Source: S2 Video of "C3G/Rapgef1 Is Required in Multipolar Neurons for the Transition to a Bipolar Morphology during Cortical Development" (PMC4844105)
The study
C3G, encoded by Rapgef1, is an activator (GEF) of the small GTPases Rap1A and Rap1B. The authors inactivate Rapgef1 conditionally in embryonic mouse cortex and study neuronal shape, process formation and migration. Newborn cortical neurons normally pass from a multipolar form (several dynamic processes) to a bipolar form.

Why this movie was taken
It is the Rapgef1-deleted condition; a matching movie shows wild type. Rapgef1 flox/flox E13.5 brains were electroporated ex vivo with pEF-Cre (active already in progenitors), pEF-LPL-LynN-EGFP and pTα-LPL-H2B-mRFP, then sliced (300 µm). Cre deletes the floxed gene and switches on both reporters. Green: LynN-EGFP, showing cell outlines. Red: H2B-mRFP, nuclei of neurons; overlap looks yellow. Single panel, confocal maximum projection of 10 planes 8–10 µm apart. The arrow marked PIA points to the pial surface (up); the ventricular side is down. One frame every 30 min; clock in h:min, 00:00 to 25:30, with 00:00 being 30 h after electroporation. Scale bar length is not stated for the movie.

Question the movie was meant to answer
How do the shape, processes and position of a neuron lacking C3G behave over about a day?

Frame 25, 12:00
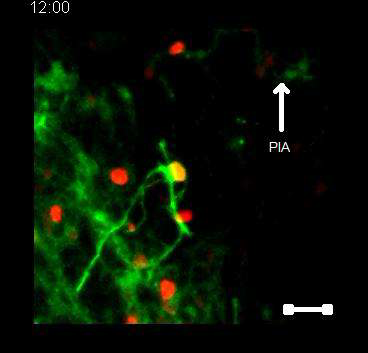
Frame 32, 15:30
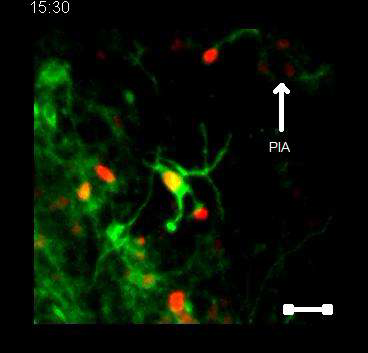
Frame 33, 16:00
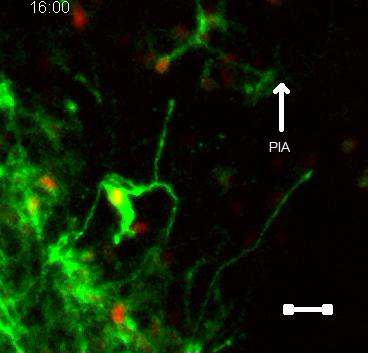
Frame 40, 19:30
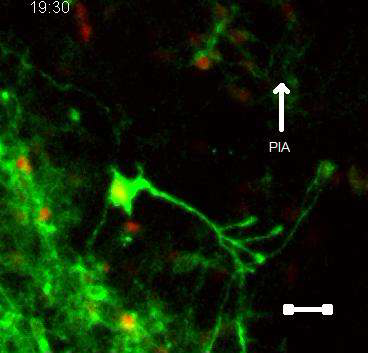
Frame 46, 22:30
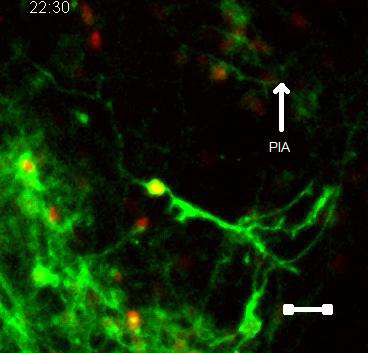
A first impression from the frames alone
Two neurites of one soma thicken and thin in antiphase. Seen: at 16:00 the ventricular trunk is broad and the oblique neurite thin. At 16:30 the trunk narrows and the oblique base is thick. At 17:00 the trunk is broad again and the oblique neurite a thread. At 18:00 the trunk has collapsed to a spike and the oblique neurite is thick, and at 18:30 both have switched again. The notes record single swellings but not this see-saw. The oblique neurite also seems to leave the soma lower when thick and nearer its pia side when thin, so two neurites could be involved. Inference: a limited pool of membrane, cytoplasm or actin/Rap-type activity may pass back and forth between neighbouring neurites without a winner, which would be a concrete form of failed symmetry breaking.

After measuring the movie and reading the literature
Neurite see-saw fails at omitted time point
In one mouse brain neuron lacking C3G, a process beside the main trunk looked thick in two of six images, but it did not take turns with the trunk once the omitted image was counted, and in one of those two images it was clearly a separate process from the thin fibre seen at other times.

Limits first. This is one cell and six frames, half an hour apart, projected through widely spaced planes with a saturated soma. Volume, actin, Rap1 activity and membrane supply were not measured, so no mechanism can be tested.

The question is whether this C3G-deleted neuron passes material back and forth between a ventricle-directed trunk and a neighbouring oblique neurite. The swellings are real: a thick process leaves the lower left flank of the soma in 2 of 6 frames, 16:30 and 18:00, with three to eight times the signal of the adjacent frames. The trunk is widest at 17:00.

The see-saw is not supported. The first reader's sheet omitted 17:30, when trunk and oblique neurite are both low. At 16:30 the trunk is somewhat narrower but loses only 5% of its signal. Over six frames the correlation is -0.13 (p 0.42). Over 15 settings it runs from -0.48 to +0.03, never with p below 0.15. Most of these values are negative, so a weak relation is not excluded.

Whether two neurites are involved is only half answered. At 18:00 a thin segment is visible beside the thick process, with contrast reached by 4% of background searches. At 16:30 the same test fails (23%). The 18:00 segment is also not visibly joined to the soma, so it could be a remnant. A thin fibre on a similar line is seen in frames 33, 35, 36 and 38, but it shifts by up to 10 pixels further down. I therefore prefer a persistent thin process plus brief protrusions beside it (about 50%) over one neurite with a sliding, swelling base (about 35%). Both are ordinary remodelling. Settings change at frame 33 but do not explain the later alternation.

No link to C3G loss follows. In the one other movie measured, wild-type S3, two basal neurites also swell and thin, without antiphase (r = -0.15). S1 and S4 were only viewed.

In the passages searched, the paper reports multipolar arrest and dynamic processes but not thickness. By eye, its Fig 7A uses frames resembling 16:30 and 18:00 as its 16 h and 20 h panels.

The nearest paper opened, PMC13538037, measured alternating extension and retraction in unpolarized cortical neurons, with phases too short for 30-min frames. Shaft widening by actin waves (PMC4805541) and transient processes of multipolar cells (PMC4389351) are also known. Nothing new is demonstrated here.

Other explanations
(1) One neurite whose base slides, zips or splits along the soma, with swelling of its base; also ordinary remodelling. For: shared distal line; no second fibre at 16:30; known waves widen shafts. Against: separate segment at 18:00, unless it is a remnant. About 35%.
(2) Limited pool passed between trunk and oblique neurite. For: five chosen frames alternate by eye; most six-frame correlations are weakly negative. Against: 17:30; r = -0.13; only 5% trunk loss at 16:30. About 5%.
(3) The thin fibre belongs to another cell or depth. For: 8-10 µm planes; dense green tissue at left. Against: it meets the soma corner in frames 33 and 36, although projection can mimic contact. About 8%.
(4) Gain or saturation change: real at frame 33, but it does not alternate with frames 34-38. About 2%.

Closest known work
Nearest opened: PMC13538037. Neurites of unpolarized cortical neurons in E15.5 slices (n = 49) and in culture (n = 101) alternate between extension and retraction; somatic actin waves retract the adjacent neurite and then enter one neurite; 25 min between phases and 2.6 waves/h in culture. Same: reciprocal behaviour of neurites of one unpolarized cortical neuron, membrane Lyn label. Differs: tip length not shaft width; no C3G deletion; faster sampling, whereas 30-min frames cannot resolve a 25-min phase. Left as new: nothing demonstrated; only an unquantified example in one C3G-deleted cell.
PMC4805541 (opened): actin waves transiently widen neurite shafts and promote competition, cultured rat hippocampal neurons.
PMC4389351 (opened): review; multipolar cortical cells alternately extend and retract processes, which appear and disappear; some form transient thick processes.
PMC3911915, PMC3240471 (not opened, search openings only): resource competition models.
PMC4844105: source paper, opened.

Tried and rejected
Arc widths at 3 radii; sector signals with permutation tests for three pairs and two windows; 15 radius/threshold settings with and without 17:30; fibre tracking in the lab frame, which did not support a strictly stationary fibre at y=210-220; ridge-contrast test against background, which supported two structures at 18:00 but not at 16:30; wild-type S3 pairs. Nucleus tracking is unreliable from frame 41 and was not used. Fig 7 could not be registered to the movie because figure files are not in the sandbox. S1 and S4 were not quantified.

